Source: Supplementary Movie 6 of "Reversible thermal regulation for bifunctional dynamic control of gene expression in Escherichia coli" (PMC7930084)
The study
The authors build a temperature-sensitive genetic switch in E. coli, based on the heat-sensitive repressor CI857 and a second repressor, PhlF, so that one gene is on at about 30 °C and another at higher temperature. They test it in colonies, in single cells and in polymer production.

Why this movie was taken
Here the switch (constructs 145+221, strain JM109SGL) drives two morphology-related genes instead of fluorescent reporters: mreB (cell skeleton) on the low-temperature side and ftsZ (cell division) on the high-temperature side. Cells were grown overnight at 30 °C, injected into a microfluidic chip with chambers, and kept at 35 °C for 8 h in flowing fresh LB medium. Single-panel bright-field imaging, 100× oil objective, no fluorescent marker. The frames carry a clock in hours (0.00 to 8.07) and a red label giving the temperature regime. The supplement states an image every 3 min (the methods say 5 min) and a 2 µm scale bar, presumably the small white bar.

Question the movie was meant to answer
Does the shape or length of the cells change over time after the move from 30 °C to 35 °C, and if so, how and when?

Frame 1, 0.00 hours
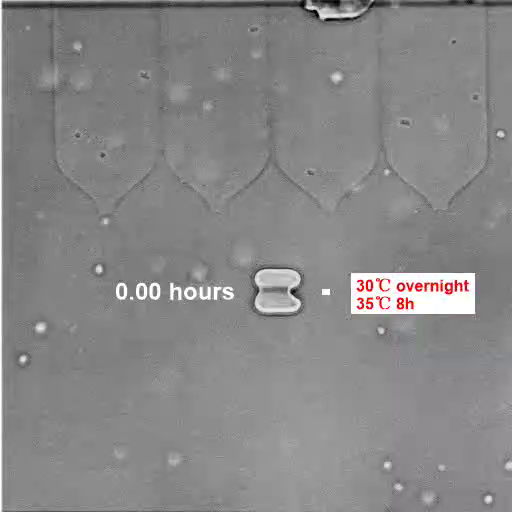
The system is a small founder population of E. coli in open-mouthed microfluidic chambers, where flowing LB supplies nutrients and progeny can accumulate or wash out. A rod's shape depends on two balanced wall-building programmes. MreB, an actin homologue, directs wall synthesis along the sides and maintains rod width, while FtsZ, a tubulin homologue, forms the midcell ring that recruits the division machinery. At 30 °C, CI857 represses the ftsZ side and mreB is on. Warming destabilises CI857, which should release ftsZ and, probably through PhlF, shut mreB down. At 35 °C the repressor may be only partly inactivated, so the experiment probes an intermediate setting of the balance. Existing MreB and PhlF must also be diluted or built up, so any shape change should lag the shift.

At time zero the few founders are of two kinds: round bodies about 1.2–1.5 µm across, and stubby ovals or short rods about 2–2.7 µm long and a little over 1 µm wide. None is filamentous. The roundness is probably the strain's 30 °C shape rather than rods seen end-on, because the paper's separate images of this strain grown at 30 °C show mostly spheres. Too much MreB could cause it: in other work, overproducing MreB swells E. coli into wide or oval cells [PMC7029139], although loss of MreB function also rounds them. Overnight starvation would add to the shortness. Bright field shows neither protein. The bright round spots are probably out-of-focus particles.

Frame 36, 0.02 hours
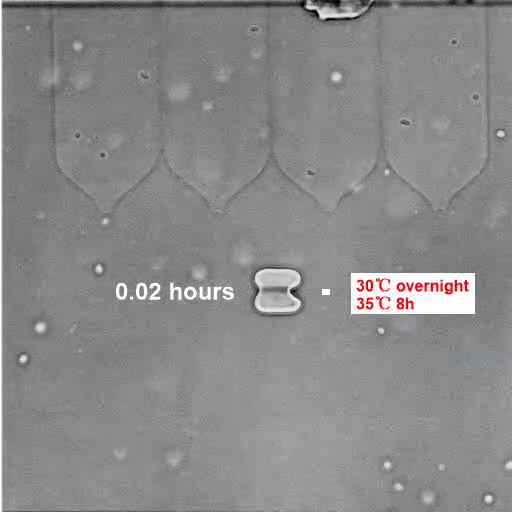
The founder cells do not visibly grow, divide or change shape over this interval, which the clock puts at about a minute. That is expected: even fast-growing E. coli in rich medium needs roughly 20 minutes or more to double, and cells from an overnight culture usually pass through a lag first. CI857 may already be losing its grip on DNA as the cells warm, but new FtsZ still has to be made and existing MreB diluted by growth, so the unchanged shape says nothing yet about whether the switch has responded.

Each cell also keeps its place and orientation in its chamber. A free bacterium would swim or jiggle noticeably within a minute, so these are probably held by the shallow chamber or stuck to its surface. That makes them traceable founders, and later elongation or division can be followed from known starting cells. Their slightly crisper outlines are within image-quality variation and are not evidence of growth.

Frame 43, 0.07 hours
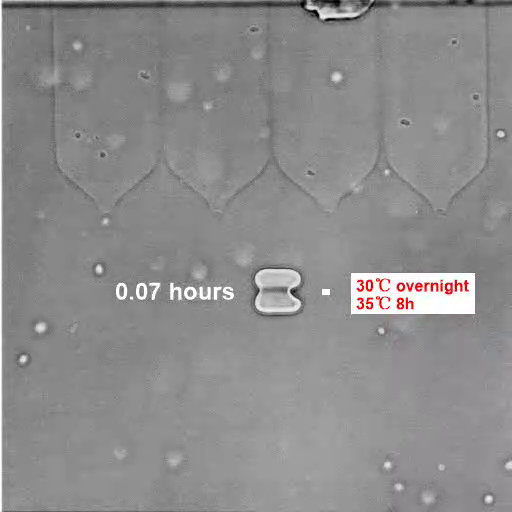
The founder cells remain in place with no visible elongation, constriction or division over these three minutes, about four minutes into the recording. This does not yet prove that they are in lag. Even a 2–3 µm rod doubling every 20–25 minutes would lengthen by only about 0.2–0.3 µm in this time, close to the limit of what can be read here, so slow early growth and true lag look the same.

Underneath, some CI857 may already be inactive and the first ftsZ transcripts may be appearing, but that is a guess because nothing in bright field reports it. With almost no growth, the MreB inherited from 30 °C has scarcely been diluted, so cell shape should still reflect the overnight state. The cells' unchanged positions and orientations over a longer interval strengthen the earlier inference that they are confined or attached.

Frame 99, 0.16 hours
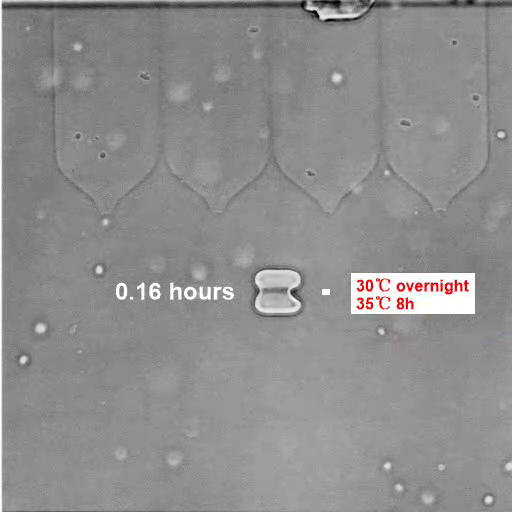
The founder cells still show no elongation, constriction or division nearly ten minutes into the recording, and this now favours lag or very slow growth. Since the start, a 2–3 µm rod doubling every 20–25 minutes would have gained roughly 0.6–1 µm, which should be just readable against the scale bar, yet the longer founders keep about the same length and the rounder ones stay compact. The cells are probably still rebuilding ribosomes and metabolism after the overnight culture, as E. coli does on re-entering rich medium, although damaged or non-viable founders would look the same for now.

Lag also holds back the switch. Heat can inactivate CI857 without growth, but making FtsZ needs active translation, and stable MreB and PhlF are diluted mainly by growth. The unchanged shape is therefore no evidence that 35 °C fails to flip the circuit. The founders also keep their positions, so they remain traceable.

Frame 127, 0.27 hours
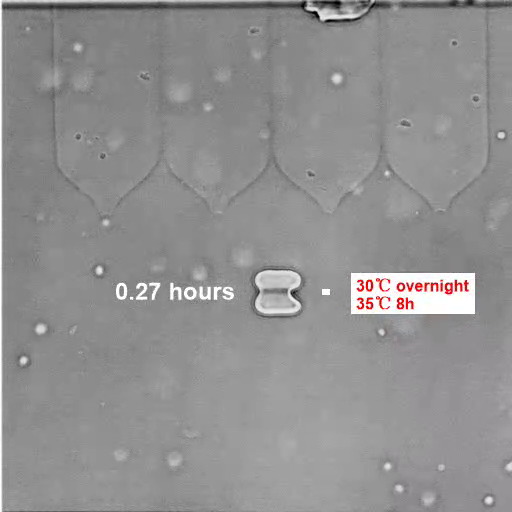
The founder cells are still in lag or growing very slowly about 16 minutes into the recording, and the case is now stronger. A 2–3 µm rod growing at a full rich-medium rate since the start would be at least half again as long by now. Instead, the longer founders keep roughly their starting length, the compact ones remain compact, and none shows a clear constriction or splits. Any small differences in outline are too close to the resolution limit to count as elongation.

Fresh LB is probably prompting these cells to rebuild ribosomes before they enlarge, though bright field cannot distinguish that from dormancy or death. The switch may already be making some FtsZ, but extra FtsZ cannot by itself produce a new cell: division also needs wall synthesis and separated chromosomes. Without measurable growth, inherited MreB and PhlF have been little diluted, so the cells' shape still reports their overnight history rather than a response to 35 °C.

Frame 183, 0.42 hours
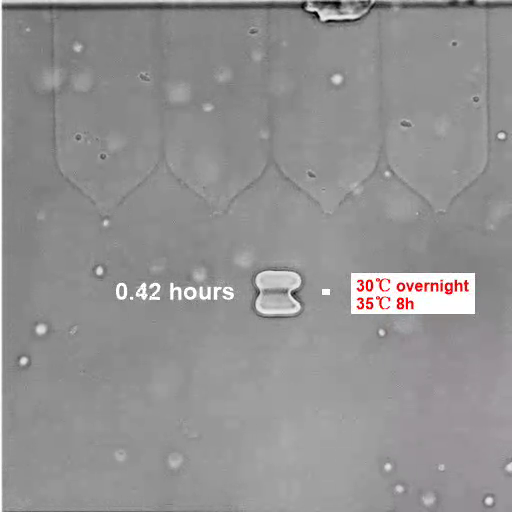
The founder cells are just beginning to enlarge at about 25 minutes, but far below full speed. The rods are now roughly 7–17% longer than at the start, and the round cells about a tenth wider, while the tiny body in the right-hand chamber has not gained length. A cell growing at full rich-medium speed since the start would have doubled or divided; none has split. This looks like the slow end of lag rather than complete arrest.

Twenty-five minutes is long enough, in actively translating E. coli, for a derepressed gene to yield new protein. The unchanged proportions, rods still stubby and round cells still round, therefore probably reflect how little new wall has been built, rather than a circuit that has had no time to react. Until growth speeds up, shape is a poor readout of the MreB–FtsZ balance. Lag after an overnight culture commonly differs from cell to cell, so founders may restart at different times; any that never do may be non-viable.

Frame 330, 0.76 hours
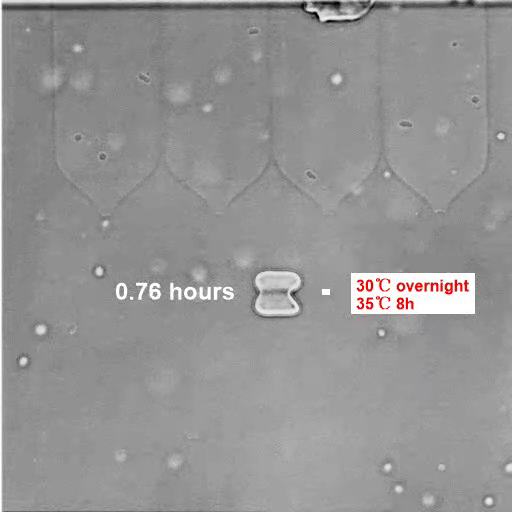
The founder cells are now clearly growing, slowly, at about 46 minutes: none has divided, but the rods have gained roughly a quarter to a third in length since the start (for example from 2.7 to 3.4 µm in the right-hand chamber). That corresponds to a doubling time of about two hours, far from the 20–25 minutes possible in rich medium. The tiny body in the same chamber has not enlarged, so sharper focus alone does not explain the gain.

The round founders enlarge too, but as discs: they widen from about 1.4 to 1.6–1.8 µm and stay nearly circular. This fits spherical cells swelling evenly, as expected if sidewall synthesis is not yet confined to a rod of fixed width, and makes a rod standing on end unlikely, since that would lengthen without widening. New wall is therefore still being laid down in the shape inherited from 30 °C.

The slowness is probably a whole-cell restart after overnight culture, perhaps lengthened by the burden of the engineered circuit, which this movie cannot test. With growth of only about a quarter to a half, inherited MreB and PhlF are still little diluted.

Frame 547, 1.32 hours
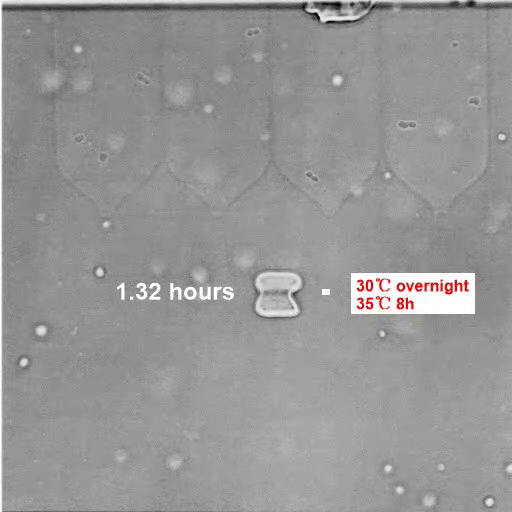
The founder cells have sped up and begun their first division. The clearest rod, in the right-hand chamber, has lengthened from about 3.4 to 5 µm and has a central waist, a doubling time near one hour. The founders near the second chamber's mouth and in the third chamber are now two rounded bodies end to end, each about 1.5–2 µm long. One tiny founder has barely changed and may be dormant or dead.

The round founders behave differently. One in the left-hand chamber has swollen to almost 2 µm across while staying nearly round, and another there and one by the right-hand chamber wall have become broad and lobed, about 2.5 by 1.5 µm. Spheres that grow wider and then cleave are what E. coli does when sidewall control is poor, so these cells have probably not yet recovered MreB-guided rod growth. The stubby rods, by contrast, lengthen at a steady width.

Constriction means FtsZ rings are working, but native FtsZ, presumably still present, could explain this first division. Renewed growth now dilutes inherited MreB and PhlF, so later generations will test the switch better. No filaments or minicells are evident.

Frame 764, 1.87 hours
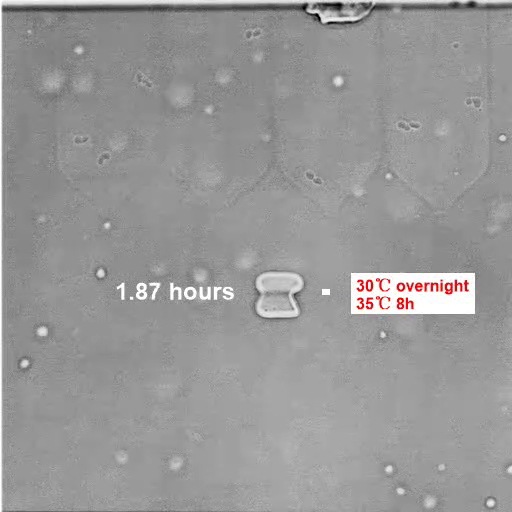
The founders complete their first division and the round ones start to give rod-like daughters. In the left-hand chamber the swollen sphere becomes three-lobed by about 1.6 hours and is a bent pair of elongated cells by now, each about 2 µm long and narrower than the sphere that produced them. That is the first sign of sidewall growth taking over from swelling. The cell by the right-hand chamber wall still has broad, rounded lobes, so recovery differs between cells.

Elsewhere the daughters of the rods separate: by about 1.6 hours gaps divide them in the second, third and right-hand chambers, and the right-hand group is now three cells, the middle one pushed to the side. Its total outline has grown by roughly a quarter to a third in 33 minutes, a doubling time of about 75 minutes or more, slower than in the previous interval. The tiny founder still has not changed.

The rods' daughters divide at about 2–3 µm, so division keeps pace with growth. Falling MreB from dilution or from the switch could explain the return to rods, if excess MreB caused the rounding, but so could recovery of ordinary wall growth in fresh medium. Native FtsZ suffices for these divisions.

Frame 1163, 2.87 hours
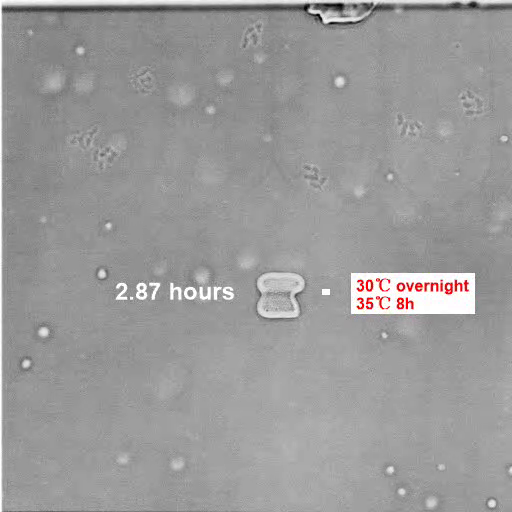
The founders become microcolonies, and most of their cells are now short rods rather than spheres. In the left-hand chamber the two daughters of a round founder are straight rods about 3 µm long and 1–1.3 µm wide by about 2.3 hours, whereas their parent swelled to nearly 2 µm across. The group by the right-hand chamber wall, still rounded early on, also contains rod-like cells by the end. Width has therefore come under control, which means MreB-guided sidewall synthesis is working; native MreB could supply this.

Each pair or small group is now a cluster about 6–7 µm across, with perhaps seven or eight cells, although overlap makes the counts approximate. That is one to two doublings in an hour, faster than in the previous interval. From about 2.1 hours end-to-end cells swing side by side; growth against surface friction probably buckles the pairs at their division sites. The two left-hand colonies now nearly touch.

Most cells are about 1.5–3 µm long, with no filaments, so division keeps up with growth. Stable MreB and PhlF inherited from 30 °C would be only two- to fourfold diluted over this hour. The tiny right-hand founder remains inert.

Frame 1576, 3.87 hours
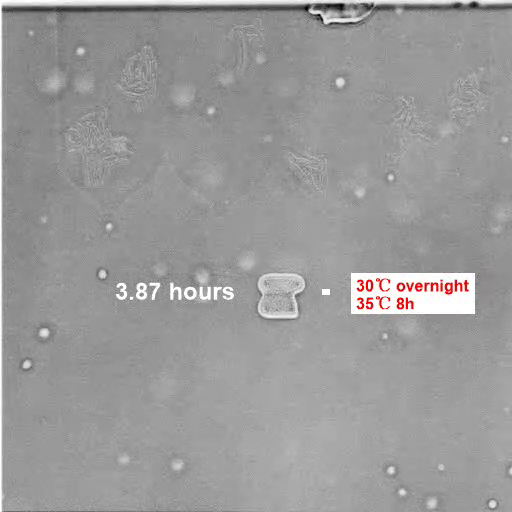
The growing cells are now elongating faster than they divide, so the microcolonies change from clusters of short rods into bundles of long, aligned rods. Cells of about 1.5–3 µm give way from about 3.2 hours to clearly longer rods, and by 3.7 hours many continuous outlines span roughly 4–7 µm. Because a focus change coincides with this, some may be touching sister cells whose septa are hidden. Colony area roughly doubles in the hour, and the two left-hand colonies merge. Long neighbours pressed together tend to align, which probably produces the parallel and fan-like packing.

This is the second step of the shape change: after round cells gave way to rods, the rods now lengthen while staying narrow. A modest rise in FtsZ should favour extra division, not long cells. In other E. coli work a two- to sevenfold excess gives minicells, while still higher or too low levels give filaments [PMC9628754], so length alone does not tell which way FtsZ has moved. Extra copies of mreB have also been reported to elongate cells [PMC7029139], and faster growth in rich medium lengthens cells too, so the timing does not identify the switch as the cause.

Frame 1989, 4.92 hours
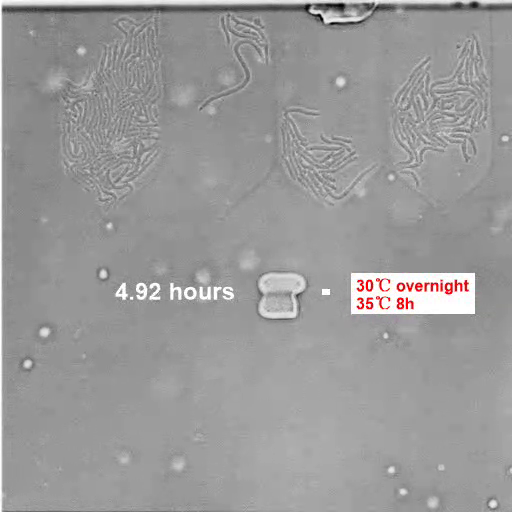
The colonies are in fast growth, and division is lagging behind elongation most clearly in one lineage. Colony area rises roughly three- to fourfold in 63 minutes, a doubling time near 30–40 minutes, and the growing colonies merge and fill much of their chambers. Sharper focus late in the interval weakens my concern that hidden septa explained the long outlines: many cells are smooth rods of about 4–8 µm. In the sparsely populated second chamber, one filament becomes conspicuous by about 4.4 hours, then bends into an S as it grows, with at least 20 µm showing no obvious constriction.

The long cells keep a fairly even width, so their sidewall machinery still works; losing MreB should make cells wide and round. This fits continued MreB with insufficient division, although native MreB could supply it and excessive FtsZ can also block division. The filament's ordinary-length neighbours suggest cell-to-cell differences, perhaps from variable expression near the switching temperature or from DNA damage. Richer growth alone may explain the moderate rods, but hardly the filament.

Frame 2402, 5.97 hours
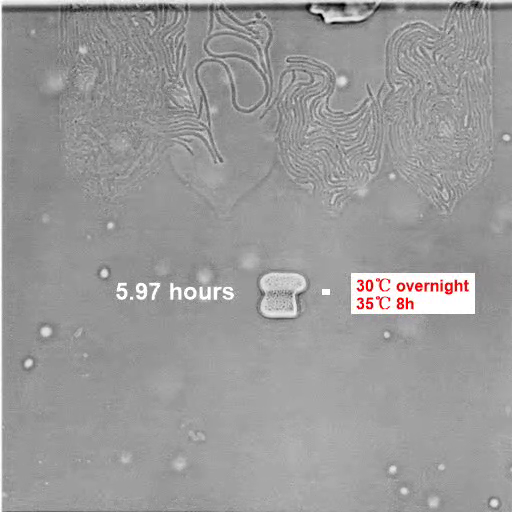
Division failure has spread from one conspicuous lineage to much of the population, while elongation continues. In the third and fourth chambers, rods of about 4–8 µm give way to continuous outlines often longer than 10–15 µm. In the second chamber, the S-shaped filament grows steadily into serpentine loops, roughly 50 µm or more if it is one cell, so it now looks like an extreme case of a shared response rather than an isolated defect. Fine septa could still be hidden.

The filaments keep an even width, so MreB-guided sidewall synthesis still works. Several generations of growth should have diluted MreB made overnight, so a switch-based cause needs continued mreB expression at 35 °C, or FtsZ made in blocking excess; DNA damage or circuit stress remains possible.

Filaments elongating against neighbours and walls buckle into parallel waves. From about 5.3 hours, pressure in the crowded first chamber apparently drives long cells past the dividing wall into the second.

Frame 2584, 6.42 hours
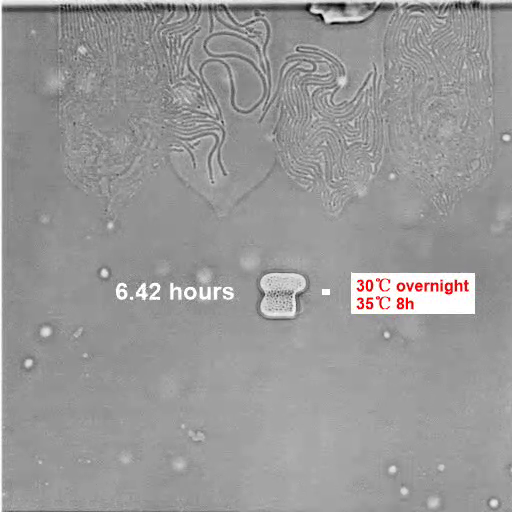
The filamentous population expands for about ten minutes, then slows sharply in several chambers at once. By about 6.17 hours, long cells in the fourth chamber have filled the remaining gap, and filaments entering the second chamber have bent toward its closed end, their tips advancing about 4–5 µm. After 6.2 hours tips and colony edges barely move. Packed chambers could hide growth by pushing cells out of the mouth, but the second chamber still has open space, so crowding alone does not explain the slowdown. Friction, a shared nutrient or temperature change, or stress from failed division remain possible.

Division has not stopped everywhere. Among the invaders, one short cell about 4 µm long bends and by 6.27 hours is a V of two pieces about 2 µm each, and a neighbouring filament has narrowed just behind its tip by 6.42 hours, leaving a knob about half a micrometre wide. The first looks like an ordinary division, although folding or breakage could mimic it; a constriction so close to the pole would yield a minicell-sized body. In other E. coli work moderately excessive FtsZ causes such polar divisions [PMC9628754].

The serpentine filament keeps almost the same loops. Even widths, with no obvious bulging or lysis, argue that sidewall control is intact. Near the first chamber's mouth, filaments lie in parallel columns toward the exit, probably aligned by outward growth pressure.

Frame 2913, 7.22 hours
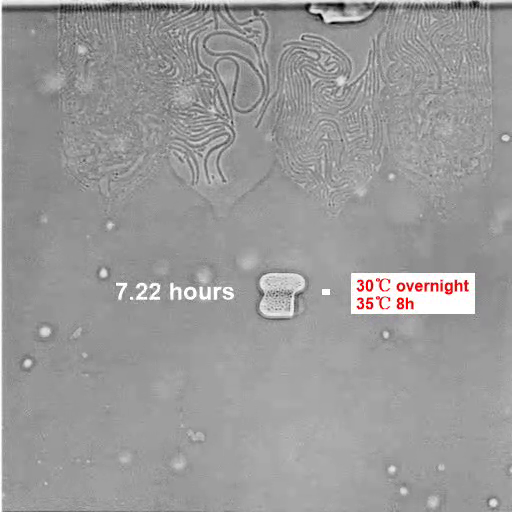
The filaments move again, mainly in one burst between about 6.6 and 6.9 hours, and a few of them divide. The constricted tip in the second chamber has come free by 6.52 hours as a body about half a micrometre across, which then stays beside the filament without growing. Because it formed at the tip, a minicell is more likely than debris, and polar release would fit extra FtsZ, though no marker confirms it. Near the left wall, a filament seen whole at 6.87 hours has left a short piece behind by 6.97 hours, probably a division, although sliding or breakage could mimic it. Most filaments still show no septum.

In the second chamber another filament slides into view within about three minutes at 6.52 hours, too fast for growth, so stored pressure must have pushed it. The invaders gain about 3–4 µm toward the closed end by 6.8 hours; then their tips stop while bodies behind bend into tighter hairpins and squeeze the serpentine filament's lower loop. Blocked tips, plus continued wall insertion or pushing from the first chamber, would produce this buckling. After about 6.9 hours movement is slow again, so the earlier slowdown was interrupted rather than reversed.

In the third chamber the colony edge advances about 2–5 µm toward the mouth. Widths remain even, so MreB-guided shape control persists.

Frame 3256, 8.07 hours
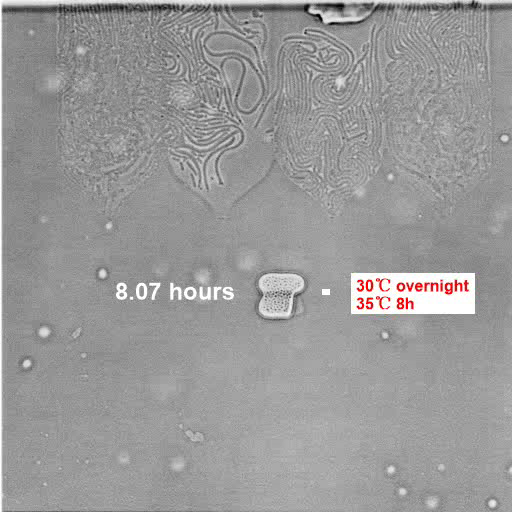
The filamentous population keeps growing slowly and some of its cells keep dividing. Near the second chamber's left wall, a smooth filament develops a kink by 7.67 hours and by 7.77 hours is two staggered rods about 3.5 and 5 µm long with free ends. The shorter piece left beside it has also become two bodies about 2 µm each, and a second small body appears at a filament tip between about 7.4 and 7.6 hours. Ends that kink, separate and slide past each other look like completed septation, although mechanical breakage cannot be excluded.

Division is patchy, because the serpentine filament nearby stays long and shows no clear constriction. Small bodies at tips beside long filaments fit an excess of FtsZ better than a shortage, since in other E. coli work excess gives minicells and, at higher levels, filaments [PMC9628754]. Slower growth letting septation catch up would also give shorter rods, and nothing here measures FtsZ.

In the second chamber, leading tips advance only about 1–1.5 µm in 51 minutes while the hairpin behind them bulges about 2 µm into open space and the serpentine loop narrows, consistent with continued buckling pressure. Filaments near the third chamber's mouth stay coiled in a spiral. Widths stay even.

Overall, round or stubby founders gave rods by about 2.3–2.9 hours, the rods lengthened after about 3 hours, and filaments followed. Without a switch-free control, the switch remains only a plausible cause.

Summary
Rod-shaped *E. coli* balance MreB-guided sidewall growth, which lengthens cells and keeps their width, against FtsZ-dependent division. Warming should inactivate CI857, raising ftsZ and lowering mreB, but new and inherited proteins make any shape change lag. Bright field shows only the outcome.

The founders were round cells about 1.2–1.5 µm across and stubby rods about 2–2.7 µm long. They began to enlarge slowly by about 0.4 hours, the round ones swelling as discs to as much as 2 µm. First divisions came at about 1.3–1.6 hours. The swollen spheres then gave narrower, rod-like daughters, and by 2.87 hours the microcolonies were mostly short rods of about 1.5–3 µm. From about 3.2 hours elongation outpaced division. Many rods were 4–8 µm long by 4.92 hours, and many continuous outlines exceeded 10–15 µm by 5.97 hours, at an even width. Crowded filaments aligned, buckled and apparently crossed into the second chamber. Movement fell sharply after 6.2 hours and, apart from a burst at about 6.6–6.9 hours, stayed slow. A few cells still split into short pieces or released tiny bodies from their tips.

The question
Yes, both shape and length change, in two steps. Round and stubby cells (0.00 and 0.76 hours) become narrow rods by about 2.3–2.9 hours; the rods then lengthen after about 3 hours, are conspicuously long at 4.92 hours, and filaments dominate where outlines are readable at 8.07 hours.

The paper's other images of this strain agree: mostly spheres at 30 °C, rods at 33 °C and fibres at 35 °C. In the companion run started from 33 °C the founders are already rods, and they too lengthen into filaments at 35 °C.

The movie therefore answers how and when, but why only partly. The sequence can be fitted to the stated design: overproduced MreB rounds *E. coli* in other work [PMC7029139], and excess FtsZ gives minicells at moderate levels and filaments at higher ones [PMC9628754]. Without a switch-free strain or protein measurements, temperature, fresh medium and circuit stress cannot be separated from switching.

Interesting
Round founders swell before they cleave, then their daughters narrow into rods within about an hour (1.32 to 2.3 hours). This suggests that sidewall control returns as proteins made at 30 °C are diluted. I am confident of the change, not the cause. Imaging tagged MreB while following single spheres would test it.

One lineage in the second chamber became a serpentine filament well before most cells were comparably long and stayed long at 8.07 hours. Variable switch expression or DNA damage could explain it. Tagged FtsZ, a DNA stain and an SOS reporter, followed by lineage, would separate these.

Two tiny bodies appear at filament tips, at about 6.5 and 7.5 hours, and a few filaments split near by (for example at 7.77 hours). Polar and patchy division beside undivided filaments could mean too much FtsZ rather than too little. Confidence is moderate for the separations, which breakage could mimic, and low for the cause. A DNA stain would show whether the small bodies are minicells.

